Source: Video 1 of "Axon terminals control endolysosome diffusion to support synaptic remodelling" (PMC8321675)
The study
The authors image acidic organelles in the axons and axon terminals of olfactory sensory neurons in living, anaesthetised Xenopus tropicalis tadpoles embedded in agarose, and track how they move in different parts of the neuron, normally and during synaptic remodelling.

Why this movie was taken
It is part of the basic description of the labelled organelles. The tadpole is from the zHB9::GFP line, in which a subset of olfactory sensory neurons expresses GFP (green); the region includes a GFP-labelled glomerulus, formed by their axon terminals, and an axonal region. Two dyes were put in the nasal cavity: lysotracker deep red (red), which accumulates in acidic organelles, and magic red cathepsin-B (blue in the caption; overlaps may look white or cyan), whose product accumulates where cathepsin-B is active. No remodelling treatment is mentioned. Confocal time series, 66 × 102 µm, 10 frames at 0.07 Hz (about 15 s apart) over 139 s. No scale bar or clock.

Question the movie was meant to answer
Where are the particles marked by each dye, do the two labels coincide or not, and how do the particles move?

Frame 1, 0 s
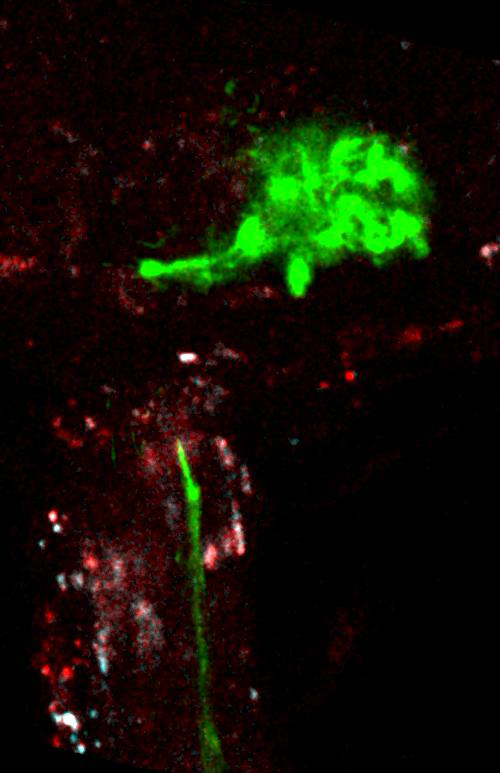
Olfactory sensory neurons are being filmed in the living tadpole where their axons leave the nerve and enter the olfactory bulb. Each neuron sends one axon from the nose to a glomerulus, where its terminals synapse onto bulb neurons. Membrane and protein turnover out here depends on endolysosomes, which in other neurons travel both ways along axonal microtubules and mature as they return toward the soma (PMC8932522). Lysotracker reports acidic lumen and magic red reports cathepsin-B activity, so a compartment with both is probably degradative, whereas lysotracker alone suggests an acidic organelle with little active protease, such as a late endosome.

GFP-filled terminals form a compact glomerulus of bulbous swellings, and one GFP axon or thin fascicle runs through the nerve below, probably leaving the focal plane before the bulb. Acidic organelles are most concentrated in the nerve, many positive for both dyes, others for lysotracker alone and a few mainly for magic red. Elongated ones lie parallel to the axon, as expected for organelles inside neighbouring unlabelled axons; the round clusters at the nerve's edge could belong to glia or to macrophages, which sit on the surface of this nerve in Xenopus larvae (PMC12320965). Few are evident within the glomerulus even when the dye signals are viewed apart from GFP; dim ones lie around its rim, and faint ones inside could still be missed. The series will test which organelles move, and whether both labels travel together.

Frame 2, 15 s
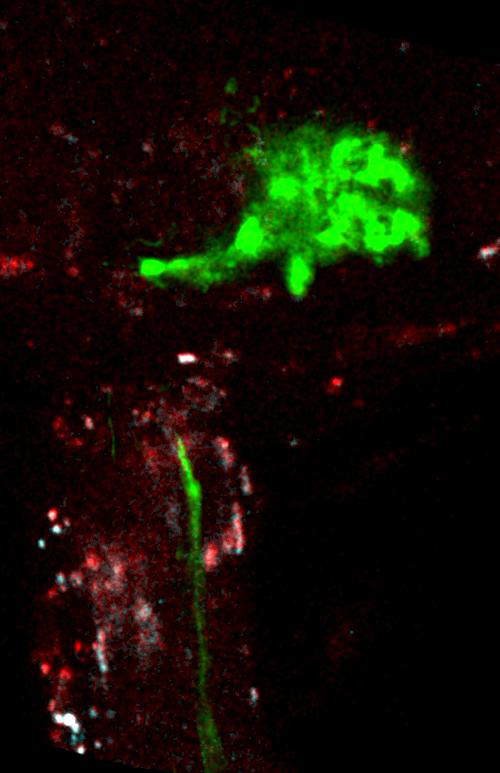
Most acidic organelles hold their place over these 15 s, while a few lysotracker-only ones shift. Below the glomerulus, beside the nerve's entry, the bright lysotracker spot now lies about 2 µm closer to the nerve, near where a fainter neighbour sat. The simplest reading is one organelle moving at a net rate of roughly 0.1 µm/s, well below sustained fast axonal transport, although a faster run with pauses would give the same displacement. The two could also have swapped brightness by changing focal depth, and the host cell carries no GFP, so its direction cannot be called retrograde.

The double-positive organelles, including the bright one between nerve and bulb, the elongated ones in the nerve and the clusters at its edge, barely move and keep both labels. They are probably docked or paused degradative compartments, or belong to non-neuronal cells. The GFP terminals keep their shape and position, so tissue drift does not explain the shift.

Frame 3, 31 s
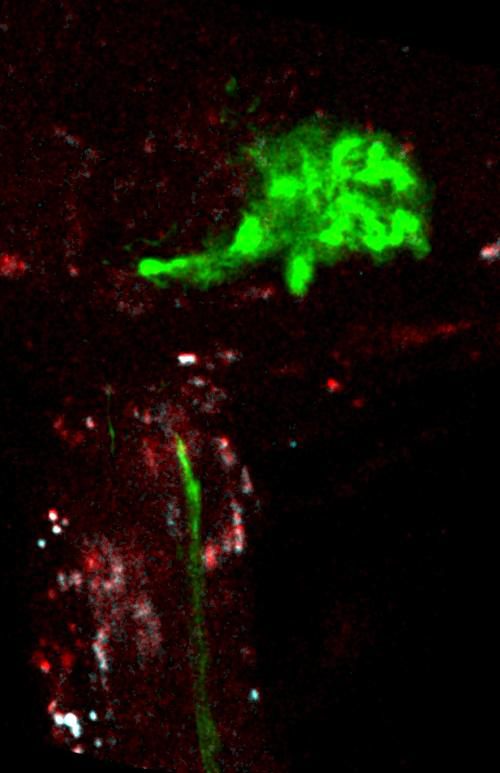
The lysotracker-only organelles remain the most changeable population. In the group at the nerve's outer edge, one keeps its place while its two bright neighbours dim, with fainter spots now about 2 µm away, toward the bulb. These could be short moves of the same organelles, at a net rate near 0.1 µm/s, but organelles leaving focus as others enter would look alike at this interval.

The bright organelle below the glomerulus has nearly stopped, shifting only about 0.6 µm, so its earlier step was not sustained transport. It now looks lobed, which fits two acidic organelles lying close together at slightly different depths as well as one that is turning, and leaves the single move I favoured unproven.

The double-positive organelles stay put: the one between nerve and bulb, the elongated ones and the edge triplet. The label balance varies slightly in some, too little to show new cathepsin-B activation. Staying double-positive while stationary fits settled degradative compartments, but their host cells remain unknown.

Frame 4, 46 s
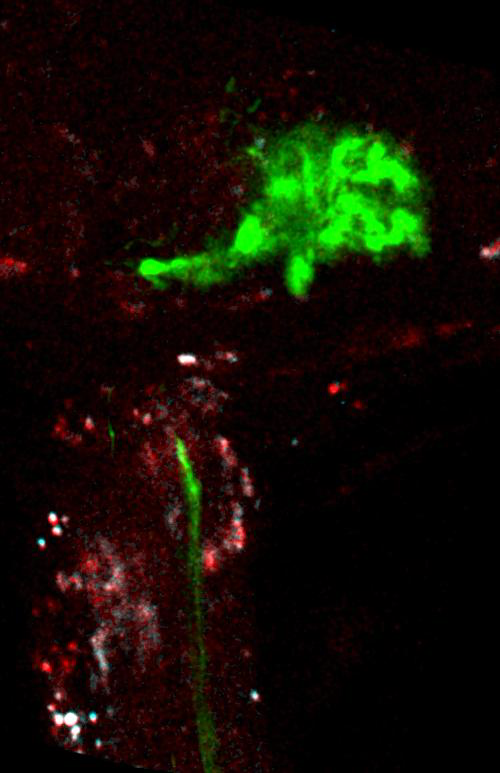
The organelles mostly jitter or stay docked over this interval; none shows a clear long run. In the lysotracker-only group at the nerve's outer edge, the same bright organelle is still anchored while its neighbours are redistributed: two small spots brighten beside it and another appears about 1.5 µm farther from the bulb than a similar spot before. The toward-bulb shifts I suggested at 31 s therefore do not continue; short back-and-forth moves, or organelles passing through focus, fit better. The bright organelle below the glomerulus again shifts only about 0.5 µm.

The double-positive organelles along the nerve keep their positions beside a stable GFP axon. The dense cluster at its far edge now resolves into separate round bodies, probably through small shifts or refocusing rather than fission. In the edge group, slight offsets between the labels, possibly from channel timing, do not show separation, so acidity and cathepsin-B activity still appear to share these compartments.

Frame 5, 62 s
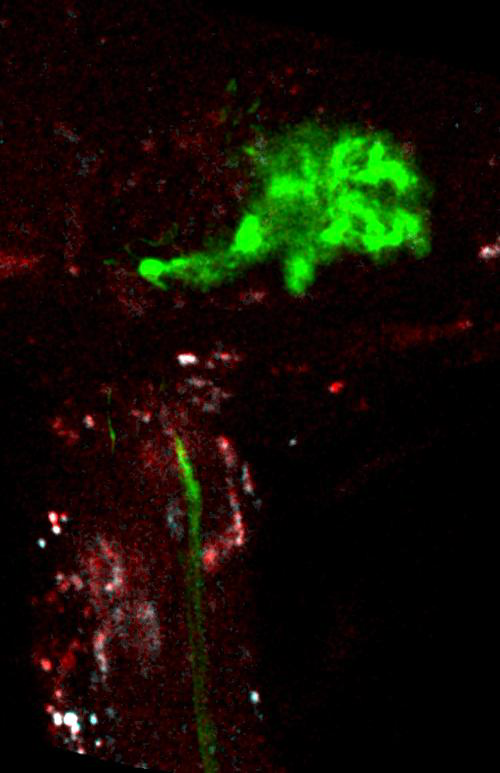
Double-positive organelles beside the GFP axon rearrange over this interval, apparently along an axon-parallel path. At 46 s they formed separate blunt bodies with a gap near the middle; now weaker double-positive signal fills that gap, and with the lower body, now slimmer, it makes a thin, nearly continuous file. Organelles sliding 2-3 µm along microtubules inside unlabelled axons would produce this, as would a compartment stretching, or a slightly different focal plane. The file's top and bottom ends hold their places, so it did not shift as a whole. My earlier description of these elongated organelles as staying put was therefore too strong. Both labels appear in the bridging material, consistent with acidity and cathepsin-B activity moving together.

The bright lysotracker-only organelle below the glomerulus stays parked. Nearer the nerve, a small body that had carried mainly magic red now carries lysotracker about as strongly at the same place, so it is an acidic, cathepsin-B-active compartment; acidification, dye loading or better focus could each have raised its lysotracker signal. In the outer-edge group, the anchored organelle persists while its neighbours blur and dim again. The edge triplet also holds, suggesting its organelles are less mobile than those in the file.

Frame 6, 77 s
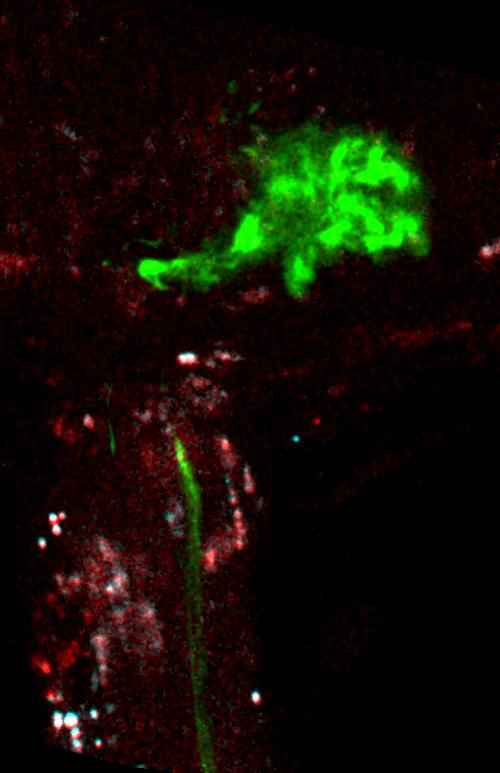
The small double-positive body below the glomerulus, near the nerve, splits into its two labels: magic red brightens where the body sat at 62 s, but lysotracker has gone from there and now marks a spot about 3.6 µm away, toward the bulb. If the two dyes are imaged one after the other, one degradative organelle setting off between exposures would look like this, and no separation of acidity from cathepsin-B need have occurred. The brighter lysotracker-only organelle, nearly parked since 31 s, also fades to a weak, blurred trace at its own site. It could instead have supplied the new spot, about 5 µm off, by a run of 0.3 µm/s, but the trace left behind makes loss of focus the simpler account.

The double-positive file beside the GFP axon now resolves into beads separated by gaps, favouring a row of discrete organelles over the single stretched compartment I considered at 62 s. They probably shifted by about a micrometre or less along a shared path. The edge triplet and the dense far cluster hold both labels in place; lysotracker is offset from magic red in the same direction across the triplet and its nearby companion, as expected from small tissue motion between exposures. The anchored lysotracker-only organelle at the edge merely elongates, consistent with jitter.

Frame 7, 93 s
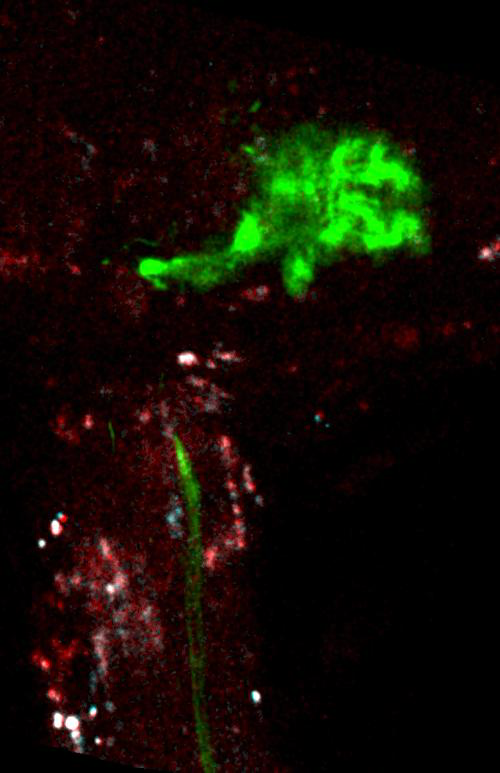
Magic red catches up with lysotracker below the glomerulus. The magic red spot has left the place it held for the whole series so far and now touches the lysotracker spot, about 4 µm away toward the bulb, close to where lysotracker alone arrived at 77 s. The best reading is one acidic, cathepsin-B-active organelle that moved between dye exposures at 77 s and has since nearly stopped, with a net rate of at least 0.25 µm/s. Such a step suits a motor-driven run, so degradative compartments can probably travel as well as sit docked. Two organelles meeting remain possible, and a second tiny magic red spot nearby shows that the site may hold more than one. The host cell is unlabelled, so movement toward the bulb cannot be called anterograde.

The edge triplet shifts too. Two of its round double-positive bodies now abut as one elongated profile, their centres closing from about 1.2 to 0.7 µm, while the third shows offset labels, as expected for either a moving organelle or two neighbours. The beaded file beside the GFP axon keeps both labels and moves by only about a bead's width, and the far cluster largely holds, so most double-positive compartments remain confined.

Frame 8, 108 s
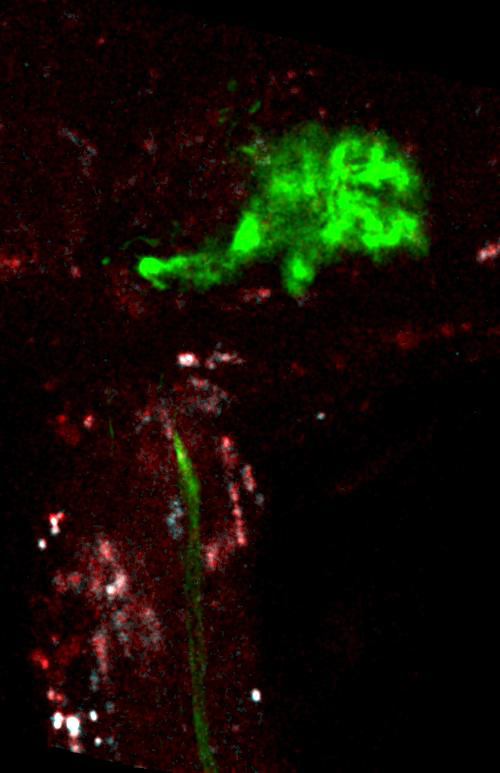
The organelle below the glomerulus has come to rest. Lysotracker and magic red now coincide in one small spot, within about half a micrometre of where they lay side by side at 93 s, as a single acidic, cathepsin-B-active organelle would after a run and a stop. Two organelles overlapping, or fusing, would look the same. The second tiny magic red spot has gone, so it moved or left focus.

In the edge triplet, the elongated profile opens again into two bodies about 1 µm apart with their margins still touching, so its merging was close contact rather than fusion. Its upper labels overlap better, although lysotracker-only material remains alongside.

Beside the GFP axon, beads in the lower file close ranks into a thinner line with its lower end nearly fixed, consistent with submicrometre shuffling along a shared path. Between the axon and the nerve's outer edge, a compact double-positive body that has been sharpening out of a diffuse patch is now among the brightest in the nerve. Both labels strengthened at one spot, which fits a body coming into focus better than one being activated. The lone double-positive organelle across the axon and most of the far cluster stay docked. Clear fast runs thus remain rare at this sampling.

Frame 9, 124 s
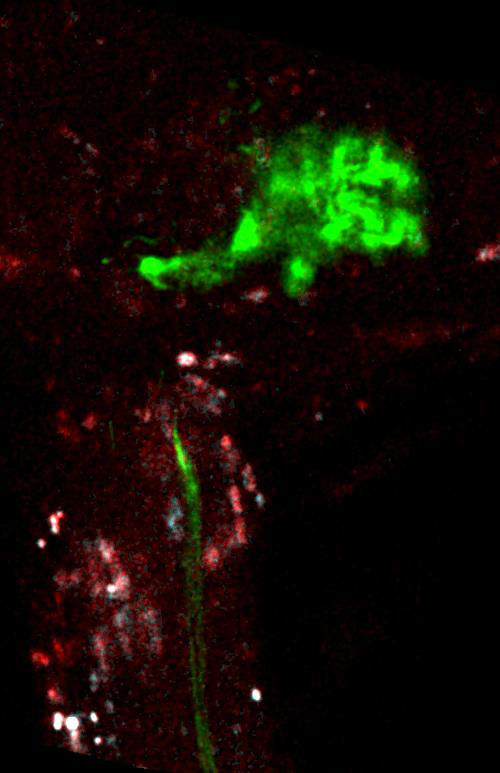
The double-positive organelle below the glomerulus stays where it stopped, keeping both labels although both are dimmer. A lysotracker-only spot between 5 and 6 µm away, farther from the nerve, brightens, but a fainter acidic body has been there since the start and has wandered little more than a micrometre. It probably drifted into better focus, so nothing here shows a run between the two sites.

Beside the GFP axon, the beads of the double-positive file gather into two blunt bodies with a gap. This gap lies about 2 µm farther from the bulb than the one at 46 s, so the file has not returned to its old arrangement; its members have regrouped, as discrete organelles shuffling along a shared path would. Its lower end shifts by less than half a micrometre.

The edge triplet remains a touching chain, with the centres of its two larger bodies still about 1 µm apart and the third pressed against the upper one, so contact does not progress to fusion. The bright double-positive bodies across the axon and at the nerve's far end stay docked, keeping both labels, while lysotracker-only neighbours along the edge rearrange and fewer are clearly visible.

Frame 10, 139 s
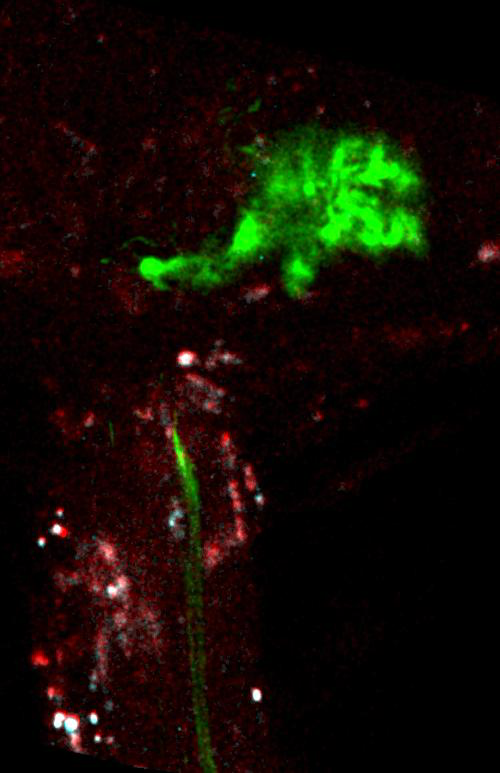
The double-positive organelle below the glomerulus is still at its stopping place, its lysotracker signal holding while magic red weakens. The lysotracker-only body 5-6 µm away also stays, so both behave as parked organelles.

In the edge triplet, the body nearest the bulb keeps its place, but the middle one is no longer resolved there, leaving a gap of about 2 µm. Magic red now marks one round body at the lower site, with lysotracker bulging from its side. The middle organelle probably slid about 1 µm against its partner and was caught moving between exposures, although it could have left focus; neither shows fusion. The file beside the GFP axon keeps its two groups and gap, with the bulb-side group beaded again and the lower group shifted about 0.4 µm toward the bulb. On the axon's other side, a small group rich in magic red but weaker in lysotracker becomes compact and bright. Bright double-positive bodies elsewhere in the nerve stay docked.

Over the series, the labels overlap in many nerve organelles but not all. Most movement is confined shuffling; one degradative organelle probably made a run of about 4 µm, and the hosts of these organelles are unidentified.

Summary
Olfactory axons and terminals depend on acidic organelles to recycle and degrade membrane and protein far from the soma. In other neurons, motors carry these organelles both ways along microtubules (PMC8932522). Here lysotracker reports acidity and magic red reports cathepsin-B activity, so double-positive bodies are probably degradative.

Throughout the series, the labelled organelles were concentrated in the nerve, with few evident in the GFP-filled glomerulus. Most double-positive bodies stayed docked or shuffled locally. The file beside the GFP axon closed ranks at 62 s, resolved into beads by 77 s and regrouped into two bodies at 124 s, a gap that persisted at 139 s; its lower end crept about 2 µm toward the bulb overall. Bodies at the nerve's edge closed up at 93 s and reopened at 108 s, arguing against fusion then. Below the glomerulus, a double-positive organelle probably ran about 4 µm toward the bulb between 62 and 93 s: lysotracker reached the new site first, magic red followed one frame later, and both labels stayed there. A second acidic body 5-6 µm farther on was present all along. The glomerulus kept its shape and moved less than 0.2 µm, so gross drift explains little. The GFP axon's visible tip lengthened by almost 2 µm while its GFP dimmed, however, which points to slow focal drift in the nerve.

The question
The movie answers this partly. Location is fairly clear from 0 s onward: both labels mark bodies mainly in the nerve and at its edge, with scattered ones toward the bulb. The dye signals viewed apart from GFP also show few in the glomerulus, though faint ones could be missed. Coincidence is also clear, but incomplete: many bodies carry both labels throughout, others lysotracker alone, and a few mainly magic red. Label offsets shared by neighbouring edge bodies at 46 and 77 s fit motion between exposures, so a brief separation does not mean two organelles. Movement is answered least well. Confined shuffling is visible, and the one probable run rests on linking spots across 15 s gaps. In the paper's faster nerve recording, sampled about once a second, some acidic organelles wander several micrometres and turn back within 15-20 s, which this movie would miss. Direction relative to the soma and host neuron remain unresolved because most organelles lie outside GFP axons.

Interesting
1. A small group beside the GFP axon, opposite the file, became compact and bright in magic red by 139 s while its lysotracker rose much less. Cathepsin-B product may be building up in weakly acidic compartments, or the group may simply have come into focus, as other bodies that brightened in both labels probably did. Confidence is low. Ratiometric pH imaging in z-stacks, with V-ATPase inhibition, would test this.

2. Lysotracker-only bodies along the nerve's edge became sparser by 124-139 s, while bright double-positive neighbours persisted. Less mature organelles might be more mobile, but bleaching or focal change could produce the same loss. Confidence is low. Fast volumetric tracking with Rab7 and LAMP1 reporters would separate these.

3. The edge bodies are round and clustered, whereas those beside the GFP axon line up with it. The edge clusters may belong to ensheathing glia or to macrophages, which in Xenopus larvae sit on the surface of this nerve (PMC12320965), and some cathepsin-B activity would then be non-neuronal. I am moderately sure of the contrast, but not of the cell type. Glial and macrophage reporters, or sparse membrane labelling of neurons, would identify the hosts.

